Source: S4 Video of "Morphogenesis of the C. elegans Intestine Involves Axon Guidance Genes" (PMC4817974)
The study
The authors film living C. elegans embryos by spinning-disk confocal microscopy, trace the outlines of the intestinal cells in 3D, and compare normal embryos with mutants and with embryos in which chosen cells were killed by laser.

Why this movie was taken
It is part of the basic description of normal development. One uncompressed embryo, apparently the wild-type reporter strain, is shown in a right lateral view, anterior left and dorsal up. The greyscale signal appears to be GFP: a membrane-targeted reporter outlines intestinal cells, and another reporter marks nuclei of pharyngeal cells, in front of the intestine. Labels give the intestinal ring number and R (right) or L (left) as assigned at the 16-cell intestine stage; an added D or V means dorsal or ventral. 8R is out of view at first. An arrow in one frame was added by the authors. The printed clock is developmental time, 281 to 417 min, about 8 min between time points. No scale is given.

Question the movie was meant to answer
How do the position and shape of cell 2R, relative to its neighbours, change over this period, if at all?

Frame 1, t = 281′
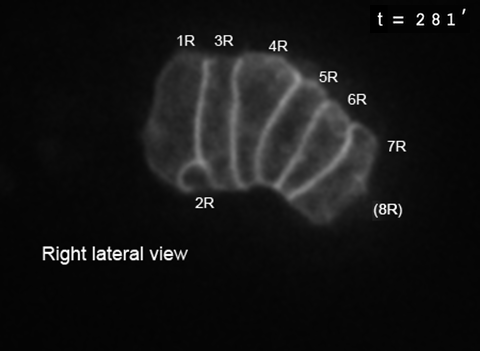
The C. elegans intestine is a simple tube descended from one founder cell, E. At the 16-cell stage its cells polarise, turning their apical surfaces toward the midline, where the lumen will form. In the standard description, these cells start in dorsal and ventral tiers, and some ventral cells then intercalate between dorsal neighbours. This produces left-right pairs stacked along the body, and later divisions in the end rings bring the total to 20, with four cells in the first ring. Adhesion, cortical tension and Notch signalling are known to influence cell arrangement; this movie labels only membranes and pharyngeal nuclei, so it can show movements and contacts but not forces.

Here the right side is already mostly in single file. Cells 3R to 7R each span most of the depth of the primordium, and the posterior ones fan around its ventral bend. Cell 2R is the exception: it shows only a small, rounded profile at the ventral edge, while 1R and 3R touch directly along nearly all of the boundary above it. So 2R has not taken a full place between them on this face. Its curved outline suggests limited contact spreading, though more of the cell probably lies deeper, out of this plane. The pharyngeal nuclear reporter is barely detectable. The test is whether 2R wedges dorsally and separates 1R from 3R.

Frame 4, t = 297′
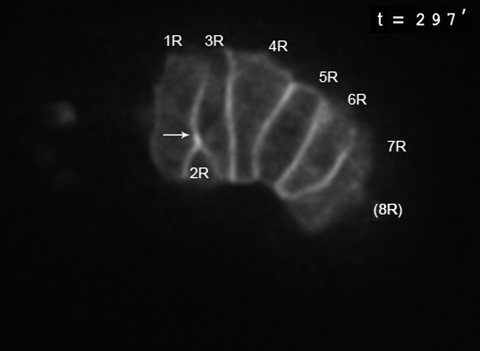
Cell 2R is beginning to intercalate: it has exchanged its rounded ventral profile for a wedge pushing dorsally between 1R and 3R. The change came mainly in the first 8 min, when the profile roughly doubled in height and took on straight flanks against both neighbours. By 297′ the wedge is shorter and narrower again, though still taller than at the start. That may be a real partial retreat or a different optical section through a tapering cell.

Above its tip, 1R and 3R still meet directly, so 2R has not separated them. The membrane reporter is concentrated at that tip, where the arrow points. This could be a thin 2R protrusion with its membranes pressed too closely against its neighbours' to resolve, or simply membranes converging obliquely. The straighter flanks suggest that 2R is spreading its contacts, probably through adhesion and cortical actomyosin, neither of which is labelled. A pharyngeal nucleus is now faintly detectable anteriorly.

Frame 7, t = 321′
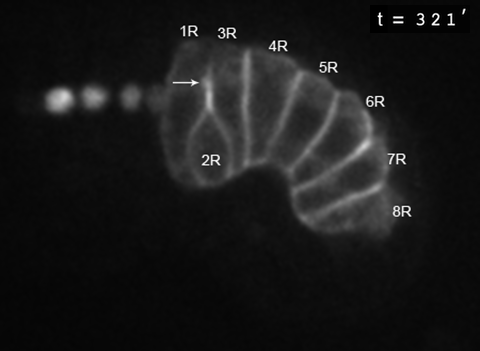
Cell 2R is now clearly intercalating: it drives dorsally between 1R and 3R as a teardrop-shaped body led by a narrow tip. The body's profile grows through every time point to more than twice its height at 297′, fastest in the first 8 min. The apparent retreat at 297′ was therefore temporary at most, or a sectioning effect.

The strongly labelled stretch above the body stays with 2R as it rises, and lengthens mainly by 313′. It ends abruptly at the fainter 1R/3R boundary, as expected if a thin 2R protrusion adds two more membranes there. This favours a protrusion over obliquely converging membranes, though its two sides remain unresolved. The protrusion probably opens a path that the body then fills, perhaps through actin-driven extension and adhesion. 1R and 3R still appear to meet dorsally, so separation is incomplete.

Posteriorly, the primordium curls more tightly ventrally and 8R comes into view. A row of pharyngeal nuclei is now visible, through stronger reporter expression, movement into the plane, or both.

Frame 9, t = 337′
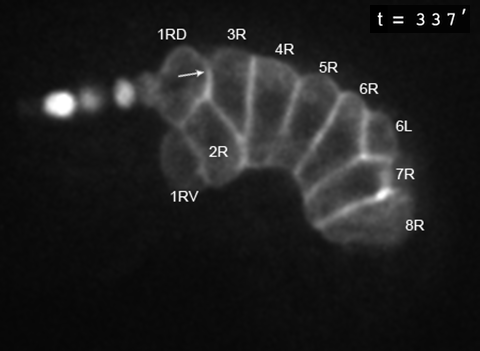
Cell 1R has divided, and 2R is now inserted almost to the dorsal side. By 329′ the strongly labelled stretch above 2R nearly reaches the dorsal edge while 1R is still one tall cell, so most of 2R's extension came before the division. By 337′ daughters 1RD and 1RV have replaced 1R, completing the right half of the four-cell first ring.

The tip then advances little, but the body of 2R turns from a teardrop into a broad polygon, with its anterior corner pushed between the daughters. 2R probably fills space opened as the daughters round up. Ventrally, 3R tapers until 2R almost abuts 4R; a thin sliver of 3R could remain. The two sides of the protrusion are still unresolved, so complete separation of 1RD from 3R is not proven.

Posteriorly, 6L appears dorsal to 6R, whereas left cells stay hidden anteriorly. The tail end as a whole is probably tilted so that its left cells show over the dorsal edge, or the optical plane has changed. Turning of the posterior rings themselves is less likely: this study's 3D reconstructions show no rotation there.

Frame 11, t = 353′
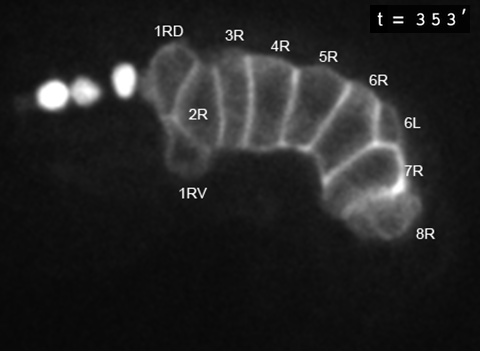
Cell 2R completes its insertion in this section: its thin protrusion opens into a full-width cell body, separating 1RD from 3R. At 345′ the strongly labelled stretch resolves into two parallel membranes with a narrow space between them, continuous with the 2R body. This confirms the protrusion interpretation. By 353′ that neck has widened several-fold, while the ventral bulge has withdrawn. 2R therefore appears to move its contents dorsally behind an established leading process, rather than simply growing.

The neighbours reshape reciprocally. 3R narrows dorsally and broadens ventrally, from a wedge into a column, so the ventral sliver at 337′ was probably real and 2R did not displace 3R from 4R. 1RV comes to lie partly beneath 2R, whose ventral end now narrows between 1RV and 3R. In other work the ring 2 cells intercalate behind ring 1 and wrap clockwise around the lumen axis, seen from the front (PMC3764189). That turn carries the right cell dorsally, so it may add to 2R's rise here. Adhesion and cortical tension probably drive the exchange of space, but neither is labelled, and a slight change in section could exaggerate it.

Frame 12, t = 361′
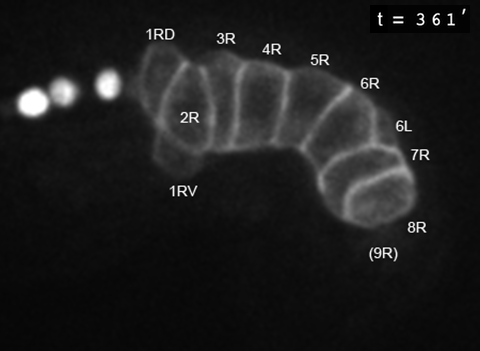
The hindmost right cell has divided: the authors now mark 9R, out of view, behind 8R. The crisp oval labelled 8R is therefore the anterior daughter of the broad, blurred end cell of 353′, adding another of the late divisions that bring the intestine to 20 cells. 7R is reduced to a curved band around it. The cleavage itself is not visible, and some of the sharper outline probably comes from the tail end tilting into the plane.

Cell 2R stays fully inserted and settles into an oval. Its middle widens slightly and its ventral end fills out, turning the oblique border with 1RV into a smooth convex curve. Its dorsal end remains narrow between 1RD and 3R, which still do not touch here. 1RD tapers ventrally, while 3R pinches at mid-height and regains some dorsal width. Cortical tension and adhesion are probably rebalancing, although slow turning of ring 2 or a small change in section could also reshape these outlines.

The pharyngeal nuclei move anteriorly slightly farther than 1RD does, but the intestine itself shows no clear lengthening.

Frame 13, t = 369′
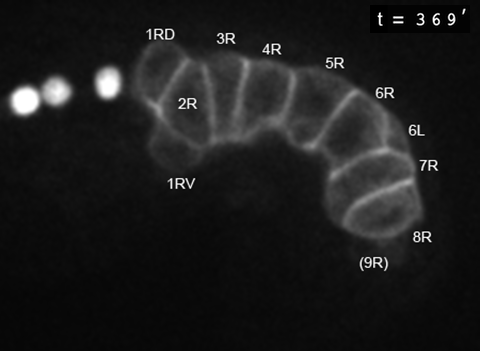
Cell 2R holds its place between 1RD and 3R while its contacts straighten. The oval becomes a kite-like polygon, with a sharp anterior corner where 2R meets 1RD and 1RV. Its convex ventral border flattens into an oblique contact with 1RV, so the filling-out at 361′ was transient. 3R also loses its mid-height pinch and again tapers ventrally. Contact tensions are probably still rebalancing, although ring turning and sectioning remain possible contributors.

The largest new change is ventral: the 4R/5R contact shortens from below, leaving a notch, while the ventral end of 5R bulges behind it. Contraction or pressure from an unlabelled neighbour could do this. In other work, primordial germ cells push lobes into neighbouring endodermal cells, which later digest them (PMC9536838), but no separate lobe outline is clear here.

The tail end shifts posteriorly and ventrally while 1RD and the foremost pharyngeal nucleus move forward. The stretch from 1RD to the 7R/8R border gains about 6%, suggesting the start of lengthening. 7R broadens ventrally as its border with 8R straightens, consistent with continued tilting of the tail end into view.

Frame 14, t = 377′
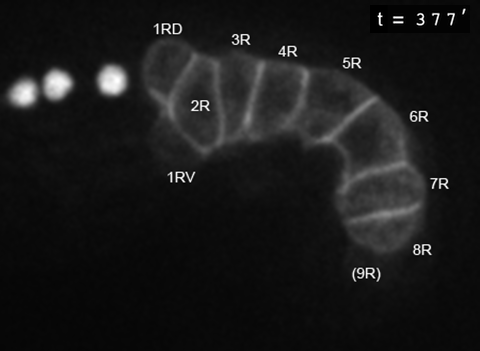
Cell 2R now occupies nearly the whole depth of the primordium on this face. Its dorsal end widens between 1RD and 3R, and its ventral end tapers to a point level with or slightly below 3R. The ventral narrowing therefore no longer looks like incomplete insertion, and the 2R/3R contact now runs almost the full depth.

The 1RV outline nearly disappears while 1RD rounds and stays clear. A small tilt or focal shift is the likelier cause: in this study's reconstructions ring 1 does not turn, so 1RV need not be moving deeper.

4R spreads ventrally and the 4R/5R notch becomes shallower. A faint curved contour now arches across the ventral end of 5R beside 6R, where the cell bulged at 369′. The bulge may therefore hold a separate body, such as a germ cell lobe, rather than record only a contraction of 5R.

Posteriorly, 6L leaves the section, 6R reaches the dorsal edge, and the 7R/8R border becomes straight and transverse, so the tail end has probably rolled its right side toward the viewer as a whole. The stretch from 1RD to the 7R/8R border gains about another 8%, most of it between 1RD and 5R, supporting the elongation suspected at 369′, although 1RD itself now shifts posteriorly.

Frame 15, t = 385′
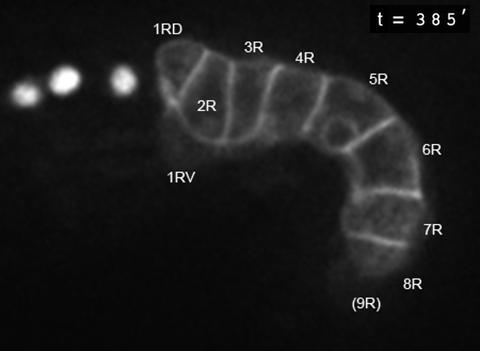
Cell 5R now encloses a membrane-bound, round profile at its ventral end, beside 6R, where 377′ showed only a faint curved contour. It is probably a primordial germ cell lobe wrapped by 5R's plasma membrane: in other work these cells push lobes into adjacent endodermal cells (PMC9536838). A large vesicle or nuclear-envelope labelling remains possible, but no other cell here shows such a ring. The inside is only slightly dimmer than 5R's cytoplasm, so signal level cannot tell whether it is a foreign cell.

Cell 2R stays inserted, but its ventral point rounds out, forming a continuous arch with 3R, so that taper was temporary. 1RD narrows ventrally into a wedge as its contact with 2R straightens, while 1RV remains nearly invisible.

Posteriorly, the 6R/7R and 7R/8R borders swing round and the tail end moves ventrally, probably through further body bending together with lengthening, about 4% from 1RD to the 7R/8R border. The hindmost pharyngeal nucleus shares nearly all of 1RD's posterior shift but the foremost shares little, so the front of the embryo does not move as one rigid piece.

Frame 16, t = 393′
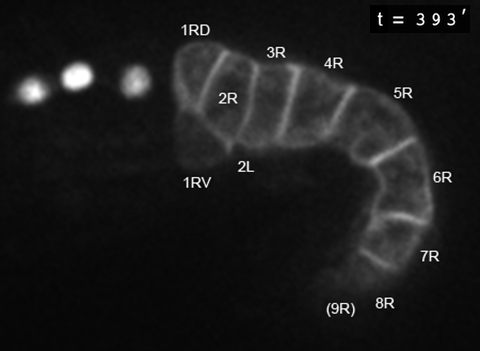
The right-hand cells of the anterior intestine are probably rotating dorsally: 2L is now labelled at the ventral edge, as a small peak between 1RV and 3R just below 2R. A left cell showing on the right face fits the clockwise wrapping of ring 2, seen from the front, known from other work (PMC3764189), although a slightly deeper section could also expose it.

Cell 2R keeps its dorsal place but loses its broad, rounded ventral end, narrowing to a point as 3R becomes more column-like. Adjustment of its contacts with 1RV and 3R could cause this narrowing, with or without the turn. 1RV regains a faint, full outline beneath 1RD, so its near-disappearance was probably a matter of tilt or focus.

In 5R, the round profile becomes an open arc at the ventral edge, consistent with a germ cell lobe seen at another level.

The intestine slides around its bend and lengthens by about another 5%: anterior cells move posteriorly, more than the pharyngeal nuclei, and the tail moves ventrally as 8R dims.

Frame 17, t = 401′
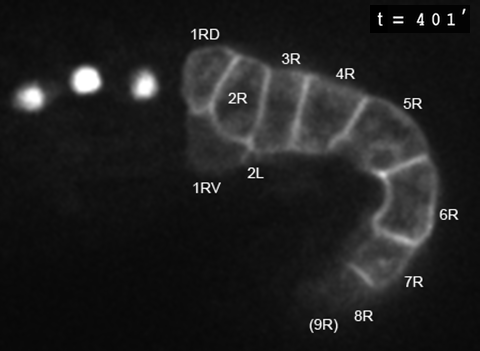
Cell 2R keeps its place between 1RD and 3R, and its ventral end rounds out against 1RV, meeting 3R and 2L at its posterior corner. 2L persists ventrally with a clearer short border against 1RV, which supports the rotation idea, though a deeper section could still contribute. Because 2R is rounded again while 2L remains, its narrowing at 393′ was probably a transient adjustment of contacts rather than part of the turn.

In 5R, the open arc becomes a closed ring beside 6R again. Its return at the same site favours a persistent primordial germ cell lobe crossed at different levels, although this membrane reporter cannot identify the germ cell.

The tail curls further ventrally and forward, and 6R's ventral surface becomes clearly concave. 6R lengthens slightly around the bend, so elongation continues slowly. 1RD and the two nearest pharyngeal nuclei shift posteriorly together, so much of the anterior movement is shared. The hindmost nucleus brightens, through reporter accumulation or better focus.

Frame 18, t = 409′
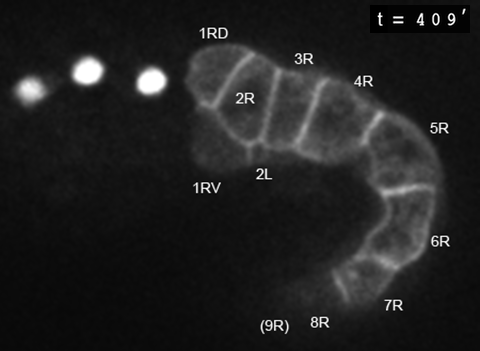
The intestine is now elongating more clearly. From the front of 1RD to the 7R/8R border it lengthens by about 8% with no obvious change in depth anteriorly, and most of the gain lies in the cells from 1RD to 5R. This fits early embryonic elongation, which in other work is driven mainly by epidermal contraction, unlabelled here, although bending into the plane could add apparent length. 4R broadens ventrally and its contact with 5R shortens from below, while the tail swings farther ventrally and forward.

Cell 2R keeps its dorsal place but leans back as 1RD broadens over a more oblique border. Its ventral end now meets 2L along a short contact rather than at one corner, so 2L's exposure persists and supports rotation. 1RV fades.

The ring in 5R blurs, consistent with a lobe at a changing level. The hindmost pharyngeal nucleus brightens further while the others change little. Reporter accumulation, tilt and focus all remain possible.

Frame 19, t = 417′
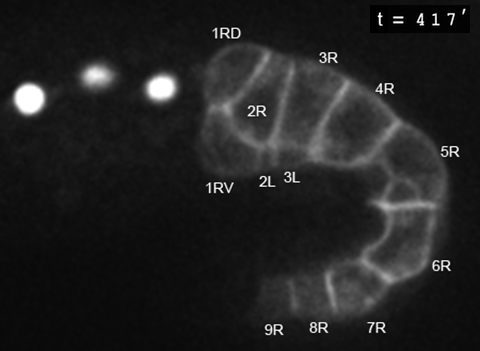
The anterior turn is now visible in ring 3 as well: 3L is exposed beneath 3R, beside 2L, as expected if right cells rotate dorsally and left cells ventrally. Its late appearance does not date the turn. In this study's reconstructions ring 3 begins rotating near 329′, before ring 2, so 3L was probably already moving ventrally out of view. A deeper section could contribute, since 1RV also regains its outline. Cell 2R stays between 1RD and 3R, its ventral end resting on 1RV and 2L. Over the movie it has therefore gone from a small ventral profile to a stable dorsal place.

3R widens, mainly dorsally. The 4R/5R contact lengthens again, so its shortening at 409′ was transient. The stretch from 1RD to the 7R/8R border gains no clear length in these last 8 min, but it is still roughly 40% longer than at 361′, and the tail end is much narrower, so the intestine has truly elongated as well as bent.

In 5R, the blurred ring sharpens into a dome on the 5R/6R border, favouring a persistent germ cell lobe. Behind it, 8R and 9R resolve as the tail curls forward and comes into plane. The foremost pharyngeal nucleus rebrightens while the middle one dims, pointing to changing depth rather than expression.

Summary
The *C. elegans* intestine builds its paired cell rings by rearranging cells that already touch, so cells must exchange contacts while the primordium stays continuous. At 281′, 2R is a small ventral profile beneath the 1R/3R contact. It sends a thin process dorsally between them (about 289–329′), and its body follows. 1R divides into 1RD and 1RV between 329′ and 337′, when 2R has already extended most of the way. The process resolves into two membranes at 345′, and by 353′ 2R's body fills the space between 1RD and 3R. Its contacts then fluctuate, but its place holds to 417′. The hindmost right cell divides by 361′, giving 8R and 9R. Meanwhile, the tail end bends ventrally and forward, and 2L (393′) and then 3L (417′) appear below the right cells, probably because the anterior intestine twists. From about 369′ the intestine also elongates: the stretch from 1RD to the 7R/8R border is roughly 40% longer at 417′ than at 361′, and its posterior part narrows, although bending and focus affect the exact figure. Adhesion and cortical actomyosin probably drive the exchanges, but only membranes and pharyngeal nuclei are labelled, so forces remain unknown.

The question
Cell 2R moves from a ventral position to a full place between its ring 1 and ring 3 neighbours. It changes from a small rounded profile (281′), to a wedge and teardrop led by a thin process (289–321′), to a broad polygon with a narrow dorsal extension (337′), then to a tall cell spanning most of the depth (353–377′). It ends as a dorsal wedge, with 1RV and 2L beneath it (417′). Its early rise is intercalation; clockwise turning of ring 2, seen from the front and known from other work (PMC3764189), probably adds to its later dorsal place. The movie answers clearly for position and sequence, best at 281′, 321′, 337′, 345′ and 353′. It answers only partly for true 3D shape, volume and mechanism, because one embryo is seen from one side in changing optical sections.

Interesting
1. 2R's body follows a thin process, so intercalation may begin with an active protrusion. In the neighbouring pharynx and valve, actin-rich lamellipodia precede such moves (PMC3764189). I am confident of the sequence, but not of the drive; passive squeezing remains possible. Image F-actin and myosin in 2R, and block protrusion or cut the process by laser.

2. A membrane ring recurs in ventral 5R beside 6R from 385′ to 417′, with a faint arc at 377′ and a bulge at 369′. It could be a primordial germ cell lobe wrapped by 5R, since germ cells push lobes into endodermal cells in other work (PMC9536838). I am moderately confident of a lobe, but not of its identity; the signal inside is too close to 5R's own to decide. Add a germline membrane marker, or ablate the germ cell precursor.

3. Left cells are exposed at different times: 6L dorsally at 337–369′, then 2L and 3L ventrally at 393–417′. The anterior exposures fit ring rotation, but their order does not give the order of turning: in this study's reconstructions ring 3 starts near 329′ and ring 2 after about 345′, while ring 1 and the posterior rings do not turn. The 6L exposure therefore more likely reflects tilt of the tail end. I am confident of an anterior turn, less so of its timing in this embryo. Track all cells in 3D, and compare Notch-pathway mutants, in which anterior twist is known to be disturbed.

